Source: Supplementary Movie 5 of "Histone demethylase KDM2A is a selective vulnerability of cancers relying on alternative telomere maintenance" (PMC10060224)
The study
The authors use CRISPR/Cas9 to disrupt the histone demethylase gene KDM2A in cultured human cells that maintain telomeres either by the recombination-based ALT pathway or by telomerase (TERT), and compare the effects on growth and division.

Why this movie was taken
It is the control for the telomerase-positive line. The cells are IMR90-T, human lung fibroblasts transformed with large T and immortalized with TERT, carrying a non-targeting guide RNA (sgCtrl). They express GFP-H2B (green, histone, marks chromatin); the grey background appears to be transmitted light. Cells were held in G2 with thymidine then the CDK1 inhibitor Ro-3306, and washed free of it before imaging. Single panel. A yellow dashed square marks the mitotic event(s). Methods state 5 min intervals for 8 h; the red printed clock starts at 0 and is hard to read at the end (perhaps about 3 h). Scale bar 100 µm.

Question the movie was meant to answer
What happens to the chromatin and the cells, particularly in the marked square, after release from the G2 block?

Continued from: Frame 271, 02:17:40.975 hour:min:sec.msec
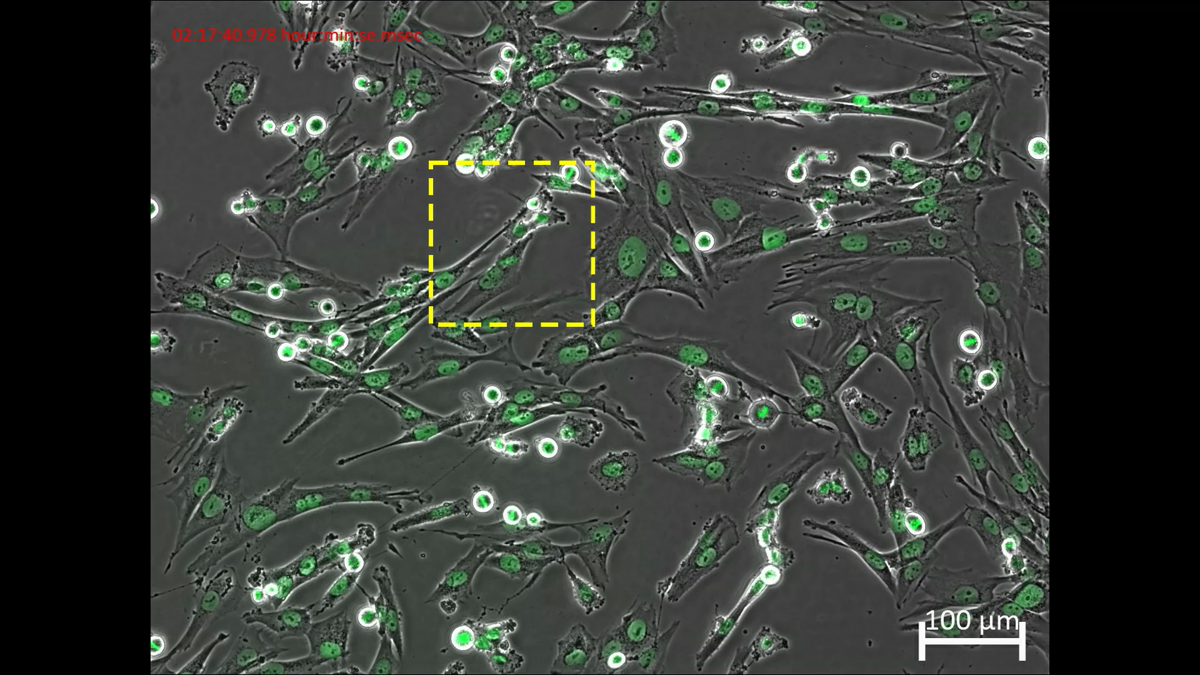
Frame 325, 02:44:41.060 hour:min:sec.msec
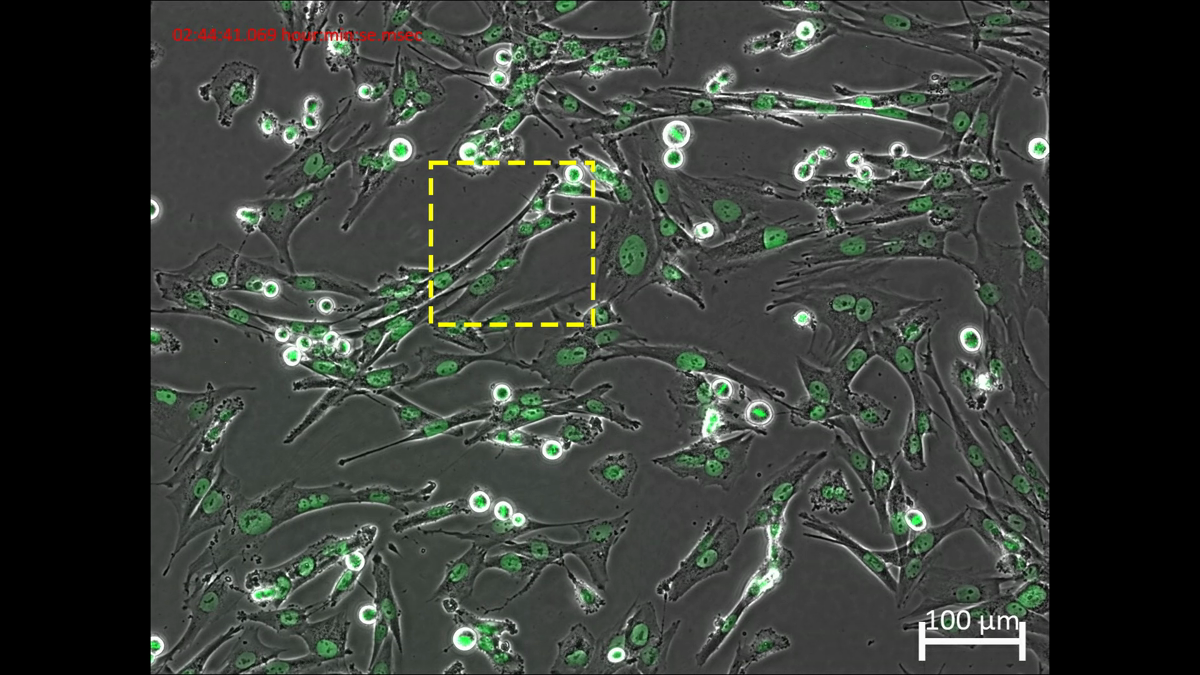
Mitotic exit in the marked square is now close to complete. The divided daughters lose most of their bright rims, flatten along their neighbours' processes and show small, softer, oval H2B masses. That pattern fits returning adhesion and chromatin decondensation as nuclei re-form, so my earlier concern about a failing daughter now looks unlikely. A round cell at the square's upper right corner stays unsplit.

The late-entering cell right of centre becomes fully spherical, and its irregular H2B resolves into a sharp bar that changes orientation over roughly 15 minutes. This confirms mitotic entry: its chromosomes have congressed, and the spindle is probably still rotating, with anaphase not yet visible.

Round cells near the upper edge, upper left and upper right become pairs at different times, and the first of these soon turns irregular and blebbed, repeating the earlier exit sequence. Other spheres keep a bar or compact H2B throughout, suggesting delayed metaphase, although poor viability cannot be excluded. The oversized nucleus stays in interphase.

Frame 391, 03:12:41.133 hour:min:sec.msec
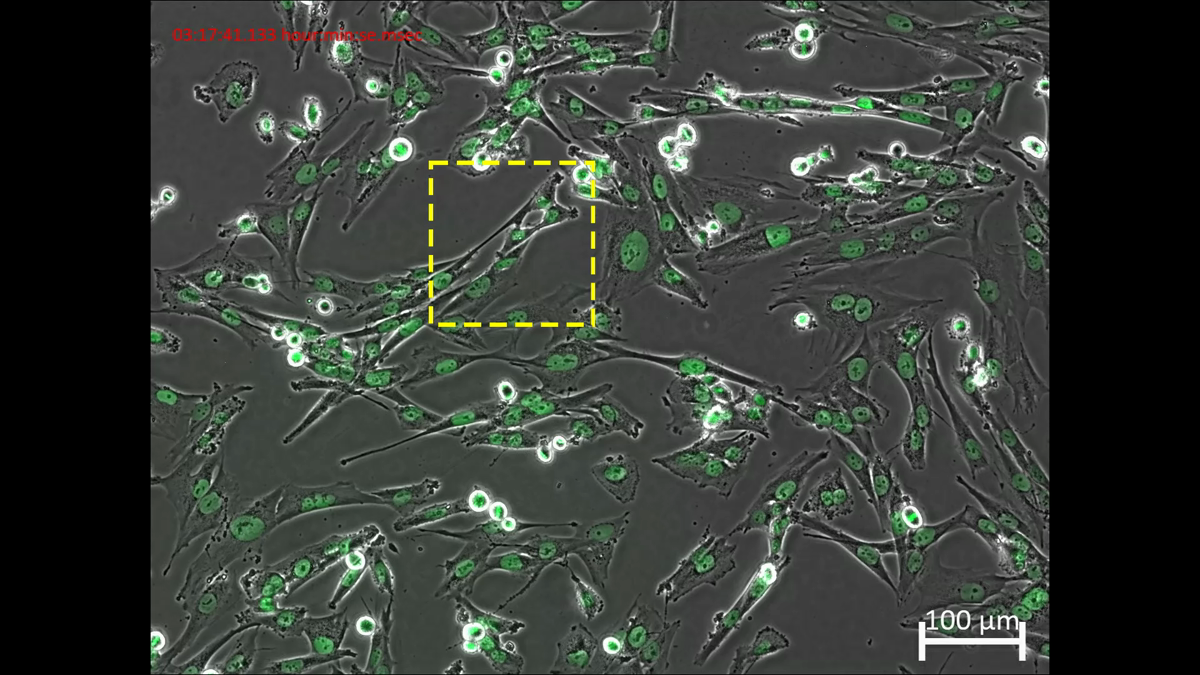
Mitotic exit now reaches the late-entering cell right of centre. Within about five minutes its aligned plate gives way to two H2B masses in a cleaving body. The daughters are separate soon after, then turn irregular and spread among their neighbours over the next 15–20 minutes. From visible rounding to cleavage takes well under an hour, so the spindle checkpoint was evidently satisfied promptly. Its daughters flatten sooner than those in the square, perhaps because the cell rounded from well-established adhesions.

Round cells near the oversized nucleus and toward the right edge also become pairs early. In the stacked pair above, the larger cell contrasts sharply with the late entrant: it keeps a distinct plate until its H2B divides in the last 10 minutes, so its metaphase has lasted more than two and a half hours and still ended in separation and cleavage. Its smaller neighbour begins blebbing shortly before, through mitotic exit or poor viability.

The marked daughters continue flattening into spindle cells with oval, softer H2B, while the round cell at the square's corner stays unsplit. Other spheres also remain unsplit, so delayed mitosis or poor viability persists in a minority even with KDM2A intact.

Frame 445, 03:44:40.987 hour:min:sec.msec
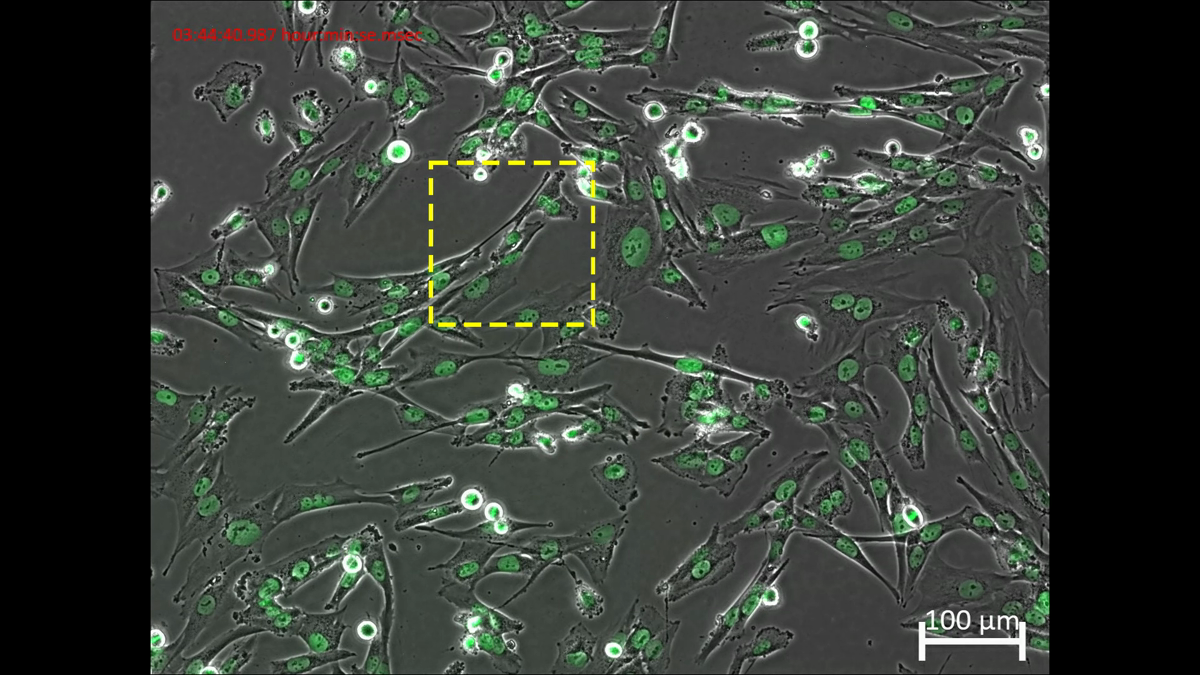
Mitosis is shifting from cleavage to re-establishing interphase, although stragglers still enter and leave. In the marked square, the divided daughters are now flat spindle cells with broader, oval H2B masses, as expected when CDK1 substrates are dephosphorylated, chromatin decondenses and adhesions mature. H2B cannot show whether their nuclear envelopes are sealed. The round cell at the square's upper right corner elongates and cleaves within the first 10 minutes, and its two bodies, each with H2B, turn irregular by the end.

In the chain below the square, a round cell becomes a pair within a few minutes, and its daughters bleb and begin flattening over the next 10–15 minutes. Round cells at the right edge and the square's upper border also appear to divide, the latter late. Along the upper strand, a cell rounds up around mid-interval with compact H2B, possibly late mitotic entry, though detachment remains possible.

A cell in the lower right keeps its H2B bar, suggesting prolonged metaphase, and several spheres remain unsplit. The oversized nucleus stays in interphase.

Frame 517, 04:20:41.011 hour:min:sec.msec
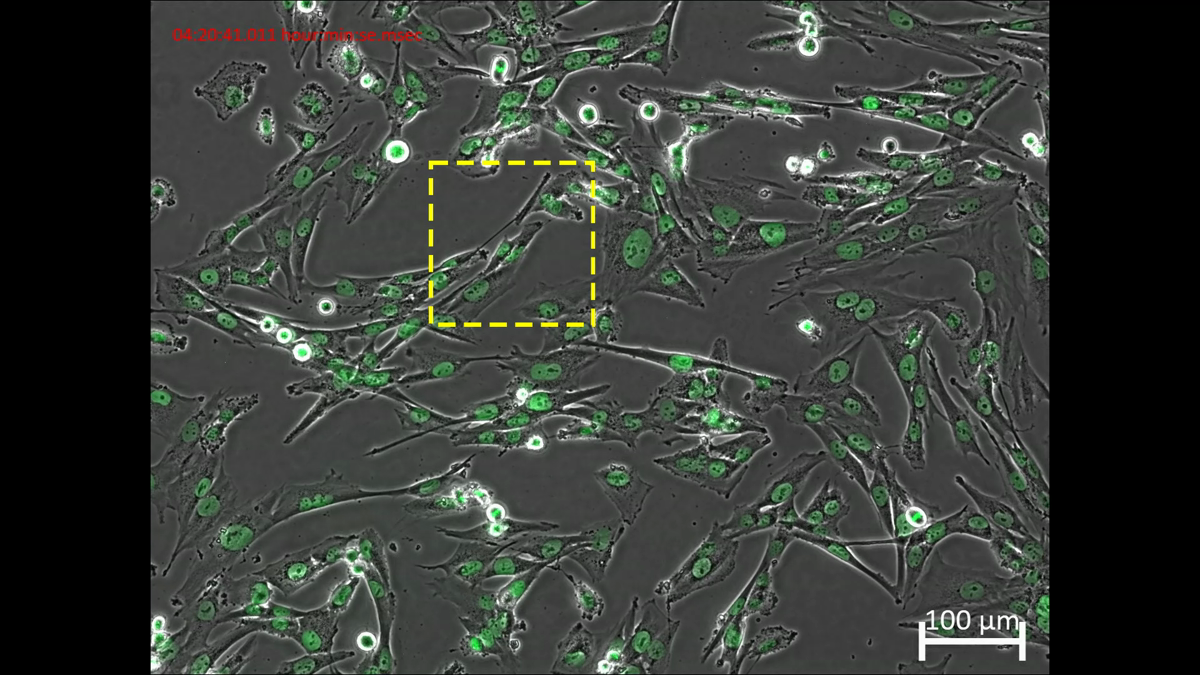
Re-establishing interphase now dominates, with only scattered divisions continuing. The late-dividing cell at the square's upper right corner has left daughters that lose their bright rims and flatten within the first 15–20 minutes. Their softer H2B masses are consistent with decondensing chromatin. The square's earlier daughters stay spread and interphase-like.

In the lower left, a round cell splits about 10 minutes in; another, lower centre, does so around the two-thirds point. Both sets of daughters become ragged and blebbed within minutes, the familiar cortical relaxation after mitotic exit. Right of the square, a bright compact cell re-spreads into a spindle.

Just above the square's corner, a sphere with compact H2B appears late, probably a cell entering mitosis four hours after washout, though a loosened cell is possible. The lower-right cell stays unsplit and keeps a sharp H2B bar to the end of the interval, so its chromosomes remain aligned rather than scattering. It has held that plate for well over an hour, which suggests that the checkpoint or the anaphase trigger is stalled. A few other persistent spheres may be checkpoint-arrested or poorly viable.

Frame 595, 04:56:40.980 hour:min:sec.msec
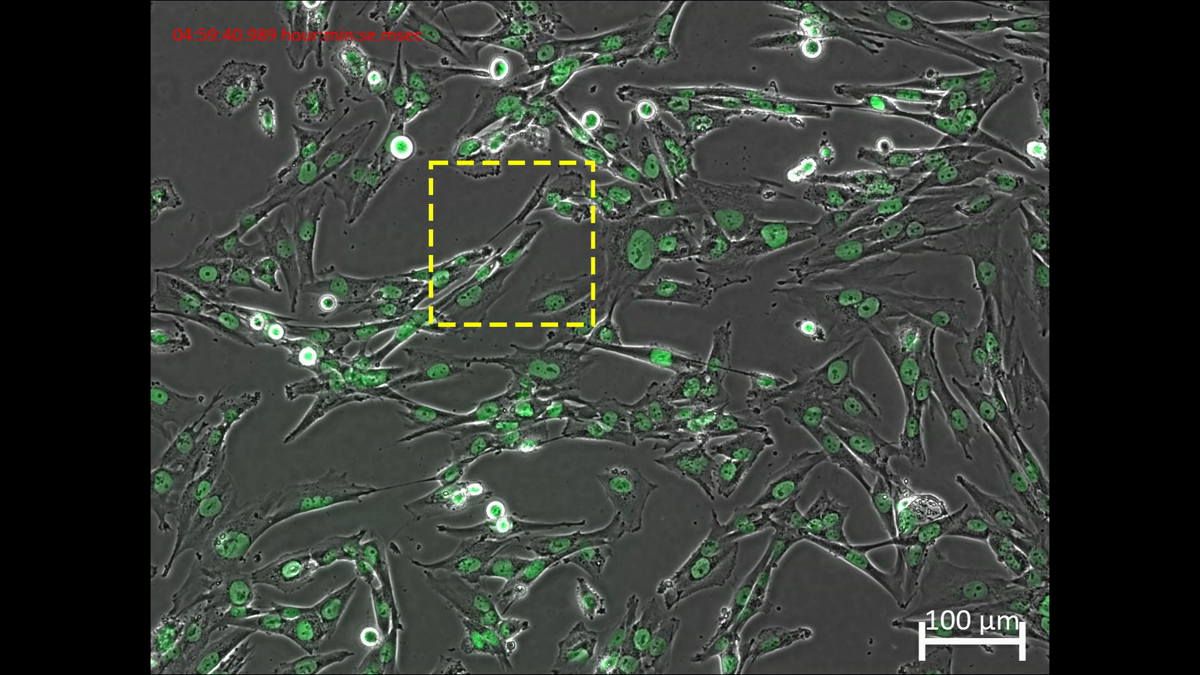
Most of the culture is now re-establishing interphase, and I see no clear new cleavage by the printed clock's 04:59. In the marked square, the daughters stay spread with oval H2B masses. Just beyond its upper right corner, a phase-bright compact cell flattens within about 10 minutes. Its H2B opens into a broad, lobed area that could be two overlapping nuclei or one misshapen nucleus. Two compact cells below the square also lose their bright rims, one early and one late, as returning adhesion would produce.

The lower-right cell with the persistent H2B bar erupts into blebs, then becomes a swollen, vesicle-filled body with little H2B inside and a bright mass beside it. This probably is death during or after prolonged mitosis, because no pair of spreading daughters follows, though slippage with severe blebbing is possible. That favours poor viability in this straggler despite intact KDM2A.

The late sphere above the square's corner and several others stay unsplit, so either a lasting checkpoint arrest or loose attachment remains possible.

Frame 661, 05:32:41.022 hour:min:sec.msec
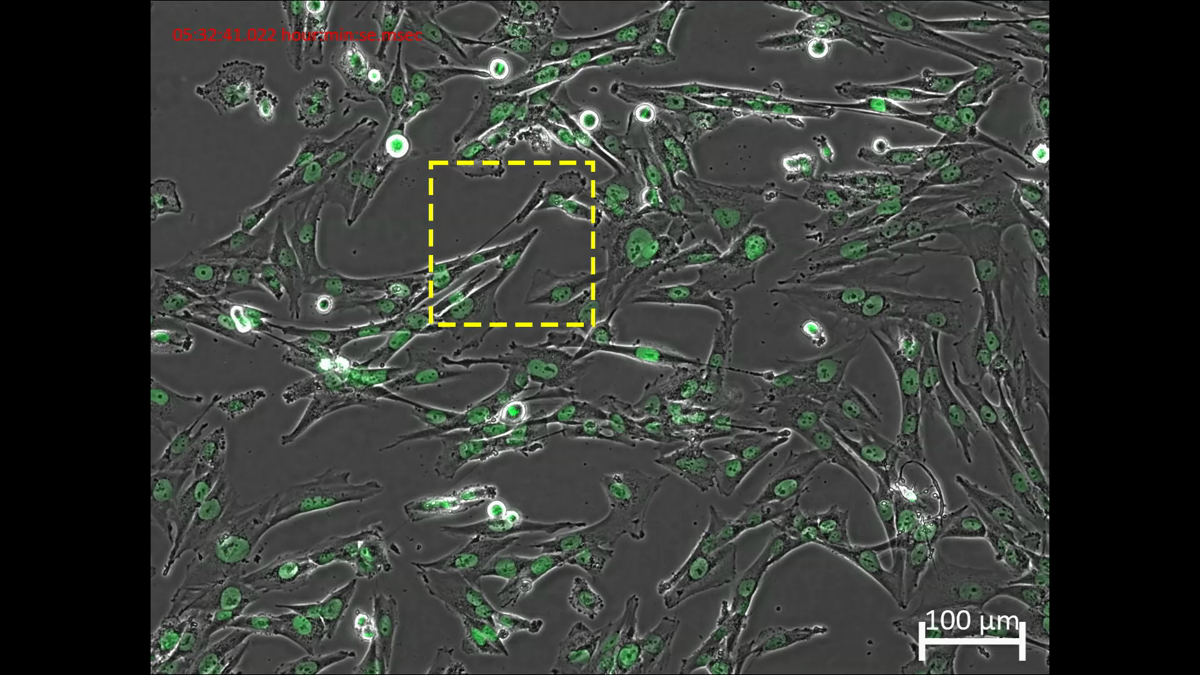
Scattered mitoses continue more than five hours after washout, so the apparent end of cleavage in my last note was only a pause. In the row of cells below and to the left of the square, a sphere that had long stayed unsplit elongates and becomes two small, touching bodies with H2B in the last 10 minutes or so. It was probably delayed in mitosis rather than dying. A round cell in the lower left becomes a ragged, blebbed pair from about mid-interval, probably another division.

Further left in the same row, two neighbouring spheres, each with its own compact H2B, move together until they share one continuous elongated outline. They may be fusing, or one may be sliding over the other.

Just below the square, a spread cell compacts its H2B, pulls in its margins and becomes phase-bright over roughly 20 minutes, consistent with fresh mitotic entry. It may have escaped the G2 block or recovered from it slowly.

The lower-right straggler collapses further into a thin, transparent balloon with debris, suggesting loss of membrane integrity and strengthening the case for death. The marked daughters stay spread with oval, interphase-like H2B. The spheres above the square's corner and the large sphere in the chain remain unsplit.

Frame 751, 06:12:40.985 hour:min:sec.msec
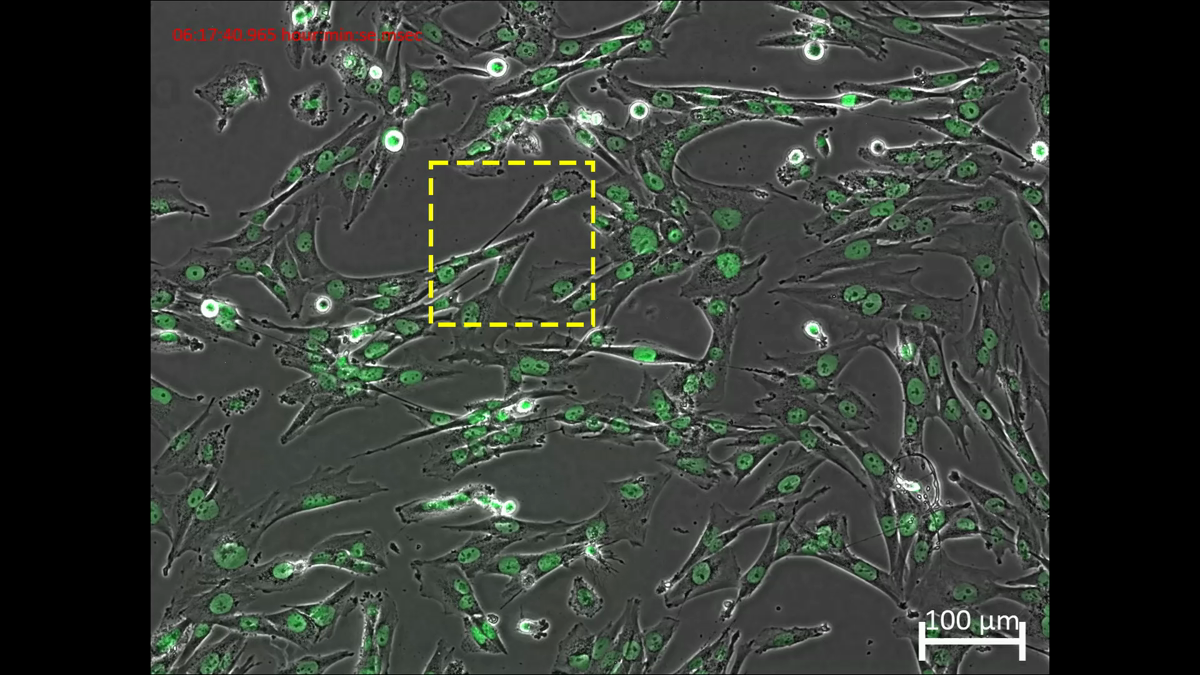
Late mitoses are still being completed about six hours after washout. The cell just below the marked square that rounded up in the last interval has now divided, confirming that it was entering mitosis. Its H2B resolves into a bar, the cell elongates with two H2B masses, and it then cleaves and starts flattening, all within roughly 40 minutes. Prompt alignment and separation imply that its spindle checkpoint was satisfied.

One unsplit sphere above the square's corner also becomes a pair around mid-interval, then turns ragged and loses its round outline. It had probably been delayed in metaphase, so my alternative of loose attachment no longer fits that cell. In the chain below the square, the large sphere, round for more than five hours, elongates and cleaves within the first 10 minutes. The bodies newly divided in the row to the left separate and lose their bright rims, consistent with re-adhesion.

Further left in that row, the two merging spheres become one larger sphere within about 15 minutes, and their H2B comes together in a single mass. The merged sphere is larger than either cell alone, so sliding one over the other fits poorly, and cell fusion is more likely. That would put two cells' chromosomes in one cytoplasm. Several other spheres remain unsplit. The marked daughters and oversized nucleus stay interphase-like.

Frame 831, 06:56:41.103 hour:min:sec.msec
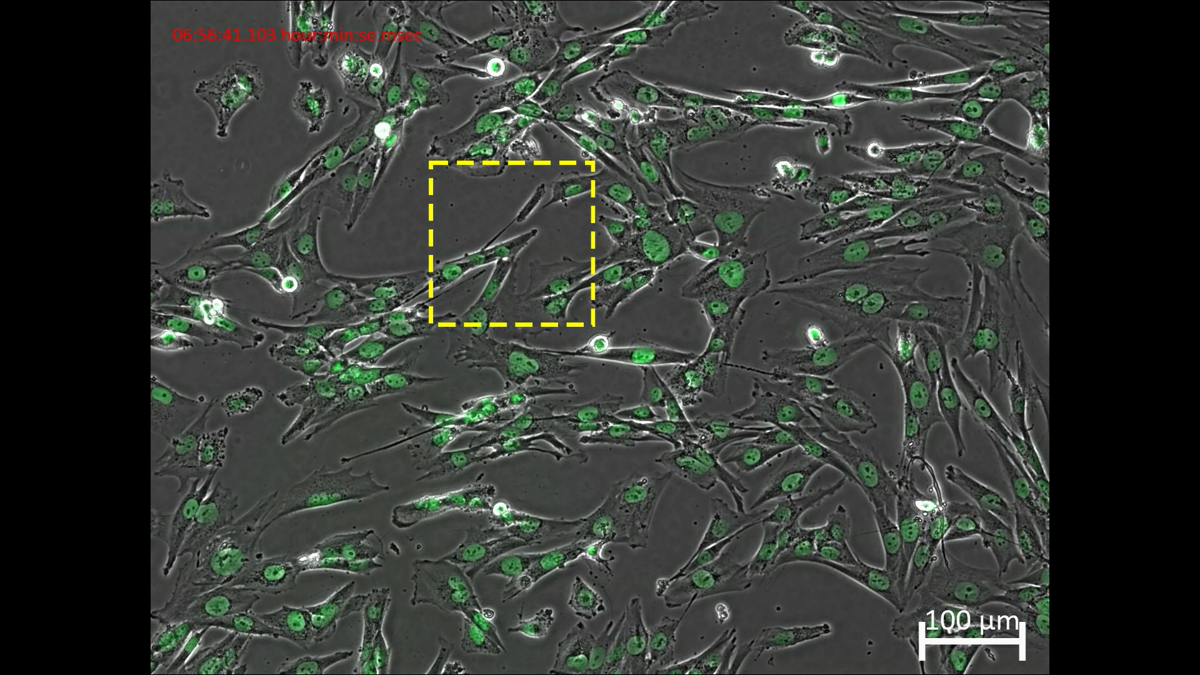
Mitosis is still finishing, nearly seven hours after washout, in some cells that had stayed round for a long time. The remaining sphere above the square's corner becomes a pair around mid-interval, then ragged. Above and left of the square, another round cell becomes two-lobed within minutes; one part later spreads while the other stays bright, probably unequal re-adhesion of daughters. The merged sphere at the left holds one compact H2B mass for most of the interval, then within the last 10 minutes breaks into a blebbed cluster of about three lobes. This suggests a division, perhaps multipolar if two cells had brought two sets of centrosomes together, though severe blebbing could look alike.

At the right edge, a compact body lengthens and loosens while its H2B broadens. It holds the daughters of the division seen there over three hours earlier, so this is late re-spreading rather than a new mitosis.

In the square, the upper daughter's nucleus advances away from an H2B-free, rod-like trailing process, probably because actomyosin moves the body faster than rear adhesions release. The other daughters remain spread and interphase-like.

Just below the square's right corner, a small compact cell rounds up; loosened adhesion is as likely as mitosis. A few spheres remain unsplit, including one small sphere at the left that shifts abruptly without dividing.

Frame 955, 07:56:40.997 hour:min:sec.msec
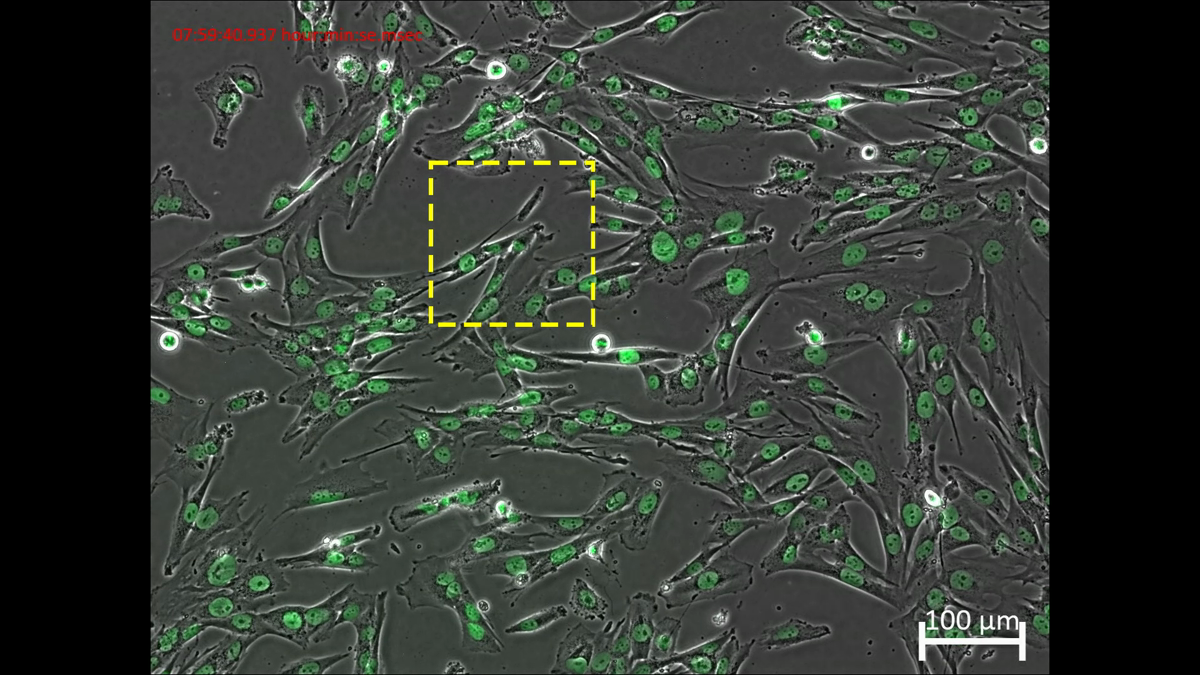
Almost eight hours after washout (printed clock 07:59), most of the culture is spread and interphase-like, but a few stragglers are still in mitosis. The small sphere left of the square stays round for roughly 40 minutes, then elongates and within about 10 minutes becomes two touching, ragged bodies, each with H2B, so its long round phase was probably delayed mitosis.

The blebbed cluster further left loses its bright lobes and spreads, as do the upper-right pairs, one early and one late, so these late-dividing cells regain adhesion much as the earlier ones did. At the left edge, a spread cell condenses its H2B, pulls in and rounds completely within about 10 minutes, then stays unsplit, probably a fresh mitotic entry. At the right edge, one of the earlier daughters becomes round again beside its spread sister; so soon after division, loosened attachment is likelier than another mitosis. The sphere below the square's right corner is also unsplit, perhaps checkpoint-delayed or poorly attached.

The marked daughters remain spread with oval nuclei, and the oversized nucleus never entered mitosis. With KDM2A intact, most visible divisions therefore end in separate, re-spreading daughters, although timing varies widely.

